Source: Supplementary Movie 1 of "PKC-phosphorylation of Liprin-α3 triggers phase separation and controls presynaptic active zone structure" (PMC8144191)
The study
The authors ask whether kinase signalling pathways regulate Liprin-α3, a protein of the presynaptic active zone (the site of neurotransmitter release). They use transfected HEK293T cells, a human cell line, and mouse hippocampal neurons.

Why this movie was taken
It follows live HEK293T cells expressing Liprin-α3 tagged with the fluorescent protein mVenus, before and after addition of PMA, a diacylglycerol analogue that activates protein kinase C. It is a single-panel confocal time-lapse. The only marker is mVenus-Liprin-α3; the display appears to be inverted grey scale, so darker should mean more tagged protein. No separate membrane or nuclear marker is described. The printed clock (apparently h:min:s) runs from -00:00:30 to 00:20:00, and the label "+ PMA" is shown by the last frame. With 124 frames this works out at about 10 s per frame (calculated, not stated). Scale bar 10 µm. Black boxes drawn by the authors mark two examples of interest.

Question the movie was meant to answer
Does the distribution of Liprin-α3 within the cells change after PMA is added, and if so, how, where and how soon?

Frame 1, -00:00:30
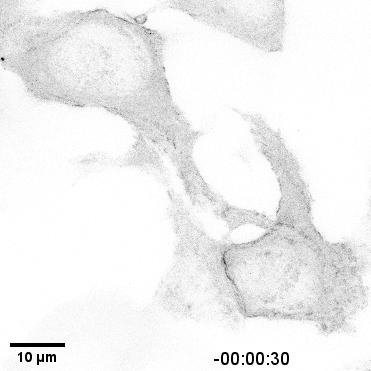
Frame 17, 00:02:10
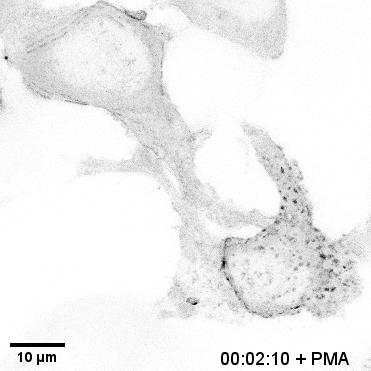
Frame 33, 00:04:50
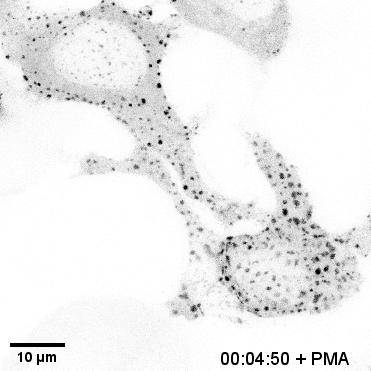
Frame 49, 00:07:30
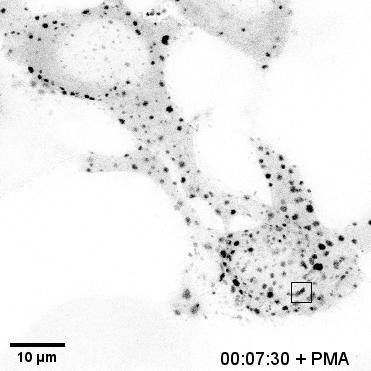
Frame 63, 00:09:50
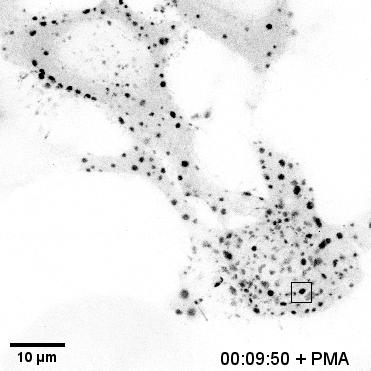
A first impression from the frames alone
Edge-lining Liprin-α3 waits for a second wave that coincides with the upper cell's switch. The lower cell's flank and process hold distinct puncta by about 1 min, yet its peripheral lining stays largely continuous to about 3:30 and is beaded by 4:10. In this interval puncta over its probable nucleus also become denser, the dim neighbour fills with puncta and the upper cell switches. The notes treat the lower cell as one early responder. Either it holds two pools with different thresholds (cytoplasmic and membrane-bound), or much of the lining belongs to the dim neighbour, or a field-wide event near 3:30 (effective PMA dose, mixing, focus) adds to a local early response. Coincidence across three cells is visible; the cause is inference.

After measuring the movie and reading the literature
Part of one cell's rim beads late
In one movie, part of one cell's rim breaks into droplets about three to four minutes after the drug, but the cytoplasm beside that stretch is about as late and other stretches of rim are early, so the movie gives no sign that being at the rim causes the delay, and the cause is untested.

The tests that would settle the cause, namely a membrane marker, separately coloured cells, a PMA tracer and z-stacks, cannot be run on this movie. There is one field and no second movie.

What is seen: after PMA the flank and process of the lower mass become punctate first (10% rise at frames 5-10), while three stretches of its lining (top-left, lower contact, free bottom) bead at about frames 28-30. The lower contact accelerates at frame 25 (23-27). Puncta over the nucleus, the bottom rim, the upper cell and the top-left cytoplasm accelerate at frames 21-23. The first reader's late rim is therefore real in part.

The rim does not wait as one structure. The process left margin, top-right and bottom-right stretches change earlier, and the upper contact thickens early and relaxes.

Is a rim position enough to cause delay? I compared edge with cytoplasm 5-11 px inside in 12 segments. The edge was later by more than 3 frames in 3 of 12, within 3 frames in 4 and earlier in 5. That speaks against a general membrane threshold. It does not prove that edge and cytoplasm move together: the correlation is 0.46 (p = 0.13), three segments do show a 4-5 frame edge delay, and bottom-right leads by 21 frames. Of the three late stretches, two are no later than the cytoplasm beside them and the third depends on the measure.

The remaining explanation is regional, at about 55%. Onset across the lower body runs from frame 27 at far left to 5 at the flank, though not monotonically. Outlines in mean images suggest a round cell overlapping an early one; a spread within one cell is also possible. The neighbour probably adds to the contact lining, which splits in two, but the free edge beads as well.

Near 3:00-3:30 the not-yet-punctate upper-right cell brightens slightly and cell area falls about 5%, but its puncta break only at frame 27. Mixing, contraction, slow focus change or chance could produce the synchrony. No nuclear-section step was found.

The source shows this field at 3 and 4 min without comment on regional order; Figs 1-3 add no PMA time course. The nearest mechanism I opened is NPH3. What is left as new is a small timing detail in one field, cause untested.

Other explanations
1. Membrane pool with a higher threshold. About 15%. FOR: 3 of 12 segments have a later edge, all by only 4-5 frames; the left lining stays continuous while the flank is punctate. AGAINST: 9 of 12 segments do not. Moving edges and fixed traces could hide small delays.

2. Neighbour contributes to the contact lining. About 50% as a contributor, under 10% as the whole answer. FOR: split line at frames 22-28; bins with two or more radial peaks rise from 33% to 83% on the contact arc, 0-5% on the free arc to frame 24. AGAINST: peak separations of 8-17 px mean nearby puncta are counted too; the free bottom edge beads at about the same time.

3. Field-wide event near 3:00-3:30 (dose, mixing, contraction). About 40% as an added cause. FOR: breakpoints 21-25 in several regions; upper-right diffuse signal 25 to 29 over frames 23-28; segmented area falls about 5%, frames 22-28. AGAINST: the upper-right cell breaks at 27; the flank has no clear break (15, 10-30).

4. Focus, drift or display for the beading. About 10%. Drift 0.35 px or less per frame in frames 1-50, no duplicated frames, no step in nuclear section at frames 22-28. A slow z change or rounding remains likely.

5. Chance coincidence of similar lags. About 30% for the synchrony; one field cannot reject it.

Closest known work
Nearest opened paper on mechanism: PMC8531446 (NPH3 in plants; passages). Same: phosphorylation of a peripheral protein followed by condensates after about 4-5 min. Differs: NPH3 leaves the membrane and condenses in the cytosol; here rim and nearby cytoplasm bead in place, with no membrane marker.

PMC8144191 (source; passages and Figs 1-3, Supplementary Fig. 1 opened): same movie and basic result. Left as new: only the uneven timing along one cell's rim and between regions in one field.

PMC9500383 (Liprin-α2 and CASK; passages): condensates in HEK293T and neurons without PMA; no regional onset found.

PMC12151379 (liprin-α/RIM; passages): no PMA time course found.

PMC3978357 (phorbol ester in HeLa; passages): cell shrinkage and macropinocytosis; relevant to contraction only.

Not opened, seen in search results: PMC10695385, PMC6753080.

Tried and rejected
- My first claim, that edge and adjacent cytoplasm are late together, was too strong: only 4 of 12 pairs lie within 3 frames and the correlation is not significant. Narrowed and lowered from 75% to 55%.
- Whole-frame sharpness as a focus test: rises with puncta.
- First 'bottomedge' ROI lay off the cell and 'topedge' inside it; replaced.
- CV along a ridge trace was noisy.
- Upper cell's lower-left margin trace missed beads visible; not used.
- Strand-tip patch loses signal; not used.
- Dim-lamella top has no secure breakpoint (16, 10-24).
- Smooth dose gradient: the late upper strand lies a few µm from the early process, so unlikely; a mixing event is not excluded.
- Searches on asynchronous onset and on PKC substrates leaving the membrane gave nothing closer.

